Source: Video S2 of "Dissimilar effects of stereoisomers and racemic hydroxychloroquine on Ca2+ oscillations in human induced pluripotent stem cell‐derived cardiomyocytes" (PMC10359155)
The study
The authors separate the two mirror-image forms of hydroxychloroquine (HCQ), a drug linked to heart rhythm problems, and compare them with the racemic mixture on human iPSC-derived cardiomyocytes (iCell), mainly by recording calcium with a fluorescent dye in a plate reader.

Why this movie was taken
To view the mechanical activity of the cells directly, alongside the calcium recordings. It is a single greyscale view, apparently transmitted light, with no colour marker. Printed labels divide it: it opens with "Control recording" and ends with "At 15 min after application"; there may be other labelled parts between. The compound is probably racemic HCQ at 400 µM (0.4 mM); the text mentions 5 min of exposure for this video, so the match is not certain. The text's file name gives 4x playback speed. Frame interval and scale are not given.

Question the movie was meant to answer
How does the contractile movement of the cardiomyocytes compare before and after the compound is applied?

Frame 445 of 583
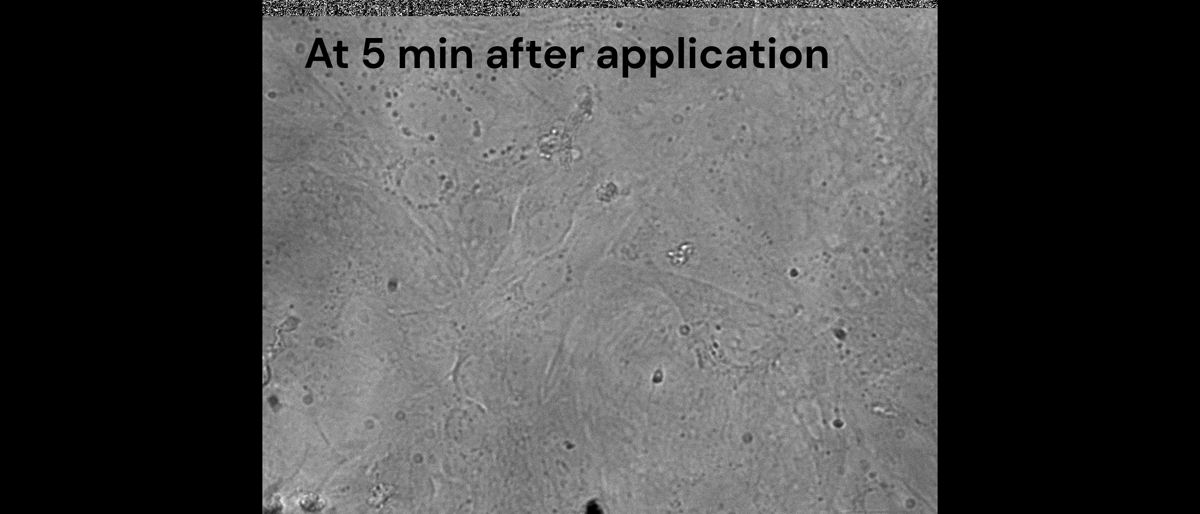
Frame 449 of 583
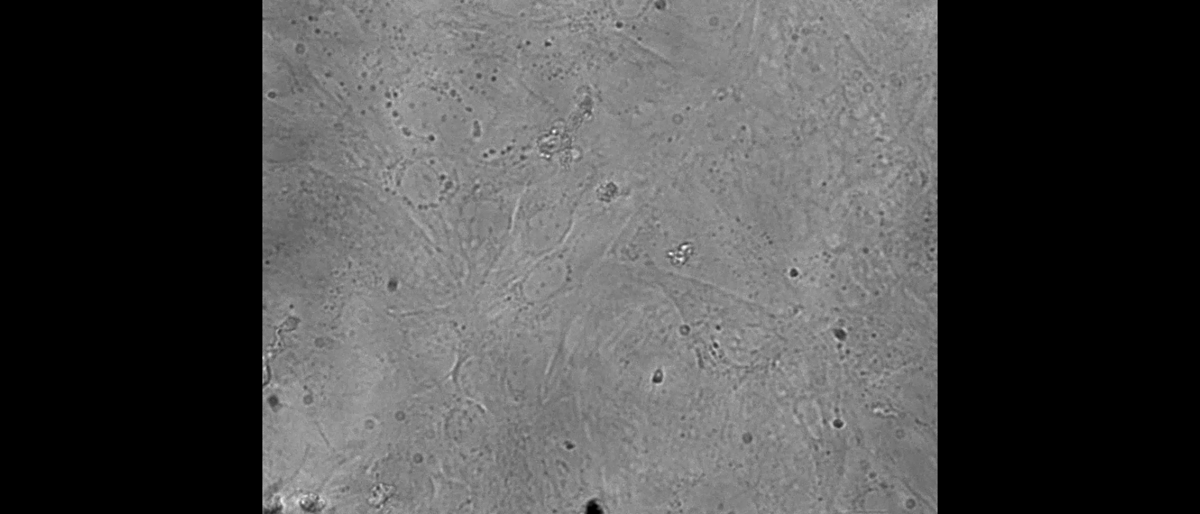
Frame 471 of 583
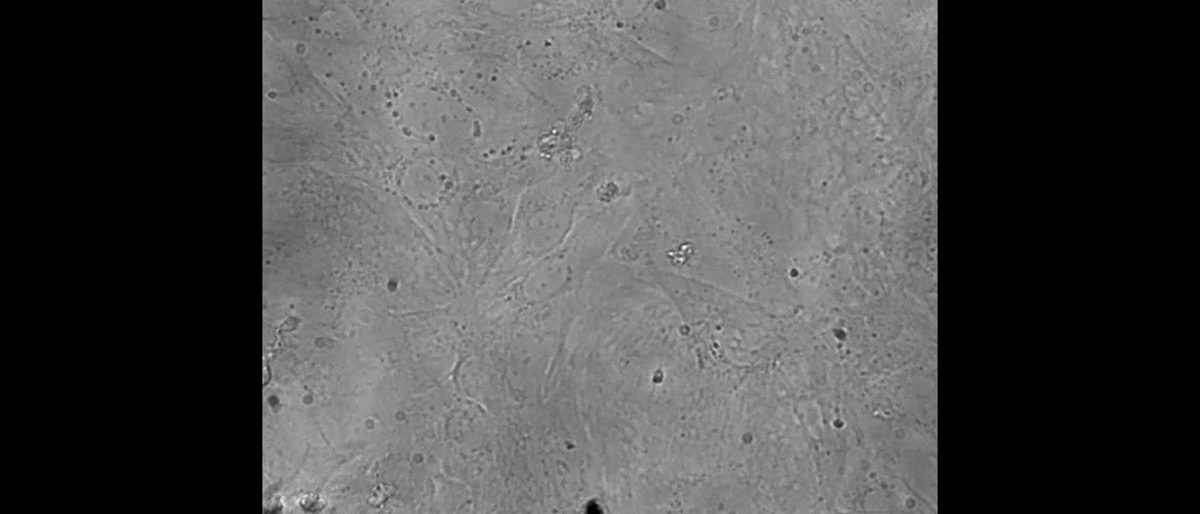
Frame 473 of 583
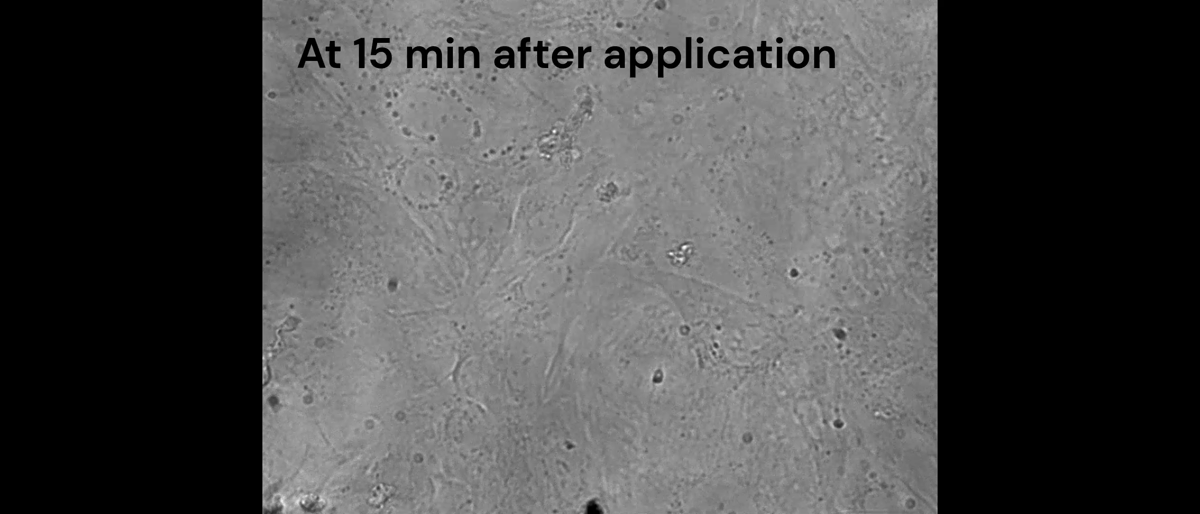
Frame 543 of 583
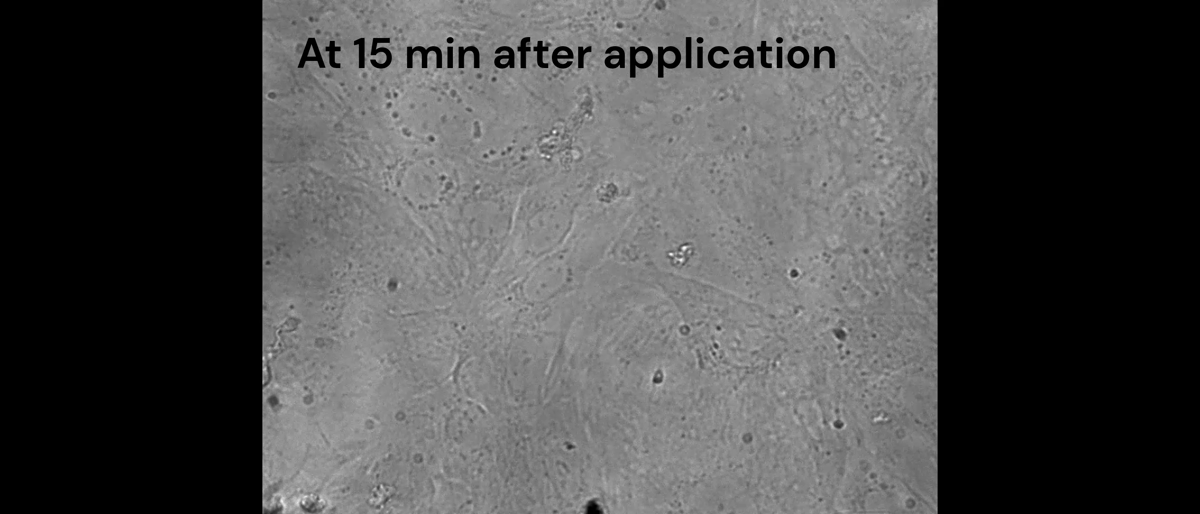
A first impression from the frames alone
The sheet makes no detectable beat late in HCQ and rests near its relaxed shape, without contracture. Seen: in control, contractions begin about every 22 frames with equal displacement. In the late recording, attached markers keep their spacing for about five such intervals, apart from a small common drift. Cells stay spread, the central border keeps its relaxed outline, and the thin bright diagonal edge beside the granule rings keeps about its control length. Known: HCQ blocks several cardiac currents. Inference: excitation failed or calcium entry became too small to trigger shortening; calcium overload with sustained shortening is less likely. Motion alone cannot separate loss of pacemaking, depolarised inexcitability, calcium channel block and uncoupling of calcium from force.

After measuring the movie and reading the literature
Silent heart-cell sheet lies looser than between beats
In one short clip labelled 15 minutes after a very high dose of hydroxychloroquine, a sheet of human heart cells shows no beat and measures looser than it was between beats, but this is a single moved and refocused field with no untreated comparison, so the cause is untested.

What is missing comes first. There is one late drug recording of one field, with no vehicle, washout, repeat well, voltage or calcium, and the field was moved and refocused. Cause and mechanism are therefore untested.

The sheet makes no coordinated beat in that clip. Control contraction moves tiles by about 1.2 px rms every 22 displayed frames; in frames 444-553 there is only a slow 0.16 px creep. Control contractions warped into late frames were recovered down to about 5-10% of full size. Local twitches of another pattern are less well excluded. The footage is live.

The labels promise more than the movie holds. Four of five labelled segments share the control's camera noise and match control frames in order, played progressively slower; I make no claim about how this arose. Those segments hold no independent drug data, and the '5 min' part is two still images. The late clip lasts about 15 s if its speed equals control. At 316 uM the paper still counts 1.3 oscillations/min after 15 min, and Fig 6d shows one peak in 30 s at 300 uM, so a silent 15 s clip cannot prove arrest. The paper's text does report complete, irreversible inhibition, so this half is not new.

The shape claim needs correction. Contracture along the normal pattern is contradicted. But the sheet does not match its control diastolic shape either: in 321 patches it is displaced against contraction by about two thirds of a beat (slope -0.67, bootstrap -0.73 to -0.60, r=-0.77), in four of four quadrants, for five of five control diastoles, and beyond a spatial-shift null. Blur and short control drift give nothing, and control relaxation is nearly complete before each beat.

Evidence against: about 40% of the late displacement is not explained by this pattern. Over a longer control drift the diastolic shape itself changed by 0.10 of a beat, in the opposite direction. Four of six dark-body spacings change oppositely to contraction, two do not, and some change by more than a contraction would. Z-dependent parallax remains possible.

Inference: active tone between beats may have been lost when calcium cycling failed (40%). Optical change (30%), passive or toxic lengthening (20%) and handling (10%) remain. The fuller claim, that HCQ removed this tone, gets 30%.

The nearest opened papers report HCQ-stopped beating (PMC8877825) and weaker contraction (PMC10196358); the passages read give no resting shape. Fig 8 was not opened. A decisive test: calcium and motion in one unmoved field before, during and after HCQ, with vehicle, blebbistatin and nifedipine.

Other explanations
(a) Very slow beating, not arrest: for, 1.3/min at 316 uM and one peak in 30 s in Fig 6d; against, text says complete inhibition. About 50%; would not by itself explain lengthening beyond the control tail. (b) Frozen or spliced footage: true of the '5 min' segment (two source images), excluded for 444-553. <3%. (c) Optical origin of the shape change: for, focus, brightness and field position all changed, and S1 shows a +0.10 shape change with drift; against, that change has the opposite sign, blur gives no bias, and the effect survives polynomial removal. Z-dependent parallax mimicking the contraction map is not excluded. About 30%. (d) Passive or non-muscle lengthening, swelling or toxicity; the paper calls the effect irreversible. About 20%. (e) Handling, cooling or medium exchange: no vehicle clip. About 10%. (f) Contracture: predicts the opposite displacement. <7%. (g) Failed pacemaking, inexcitability, Ca-channel block and uncoupling of calcium from force cannot be told apart by motion; the reported concordant loss of Ca signal argues against pure uncoupling. (c)-(e) concern shape, (a) rhythm; they overlap and do not sum to one.

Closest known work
Nearest, opened: PMC10359155 (source), same cells and drug, complete loss of oscillation and contraction; nothing on resting shape. PMC8877825 (passages opened): HCQ 10 uM, alone or with azithromycin, stopped beating in some iPSC-CM cultures over 7 days, by motion vectors; slower exposure, no resting shape in those passages. PMC10196358 (passages opened): 1-10 uM HCQ lowers contractile force in porcine slices, prevented by an L-type agonist; no fall in diastolic force in the HCQ passages read. PMC9130770 (passages opened): HCQ lengthens beat interval in SAN cells and hiPSC-CMs; no mechanics. PMC10369049 (passages opened): slowing and weaker contraction in mouse cells, but faster beating in human iPSC-CMs, so the sign of the rate effect differs. Search results only, not opened: PMC9323146 (SAHA, decreased diastolic tension in adult cardiac muscle), PMC4378962 and PMC4081631 (chloroquine relaxes airway smooth muscle). Left as new: only the displacement beyond control diastole in one HCQ-silenced field; ten searches of open papers found no report of it.

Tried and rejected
Slowing across the 'HCQ', '1 min' and '5 min' segments: rejected, they replay the control recording more slowly. Hidden coordinated twitches: not found by an injection-tested projection. Incomplete diastolic decay as the cause of over-lengthening: not supported by the S1 average beat. Affine, quadratic and quartic distortion: effect persists. Blur and short control drift: slopes about 0. Longer control drift: not null, +0.10 of amplitude, r=+0.58, opposite sign. Dark-body spacings: partial agreement only. A check gave no output; a check (S1 flow) failed to detect beats because of drift and is not used, replaced by patch matching in a check, where a few onsets are unevenly spaced (interval SD 2.7 frames).

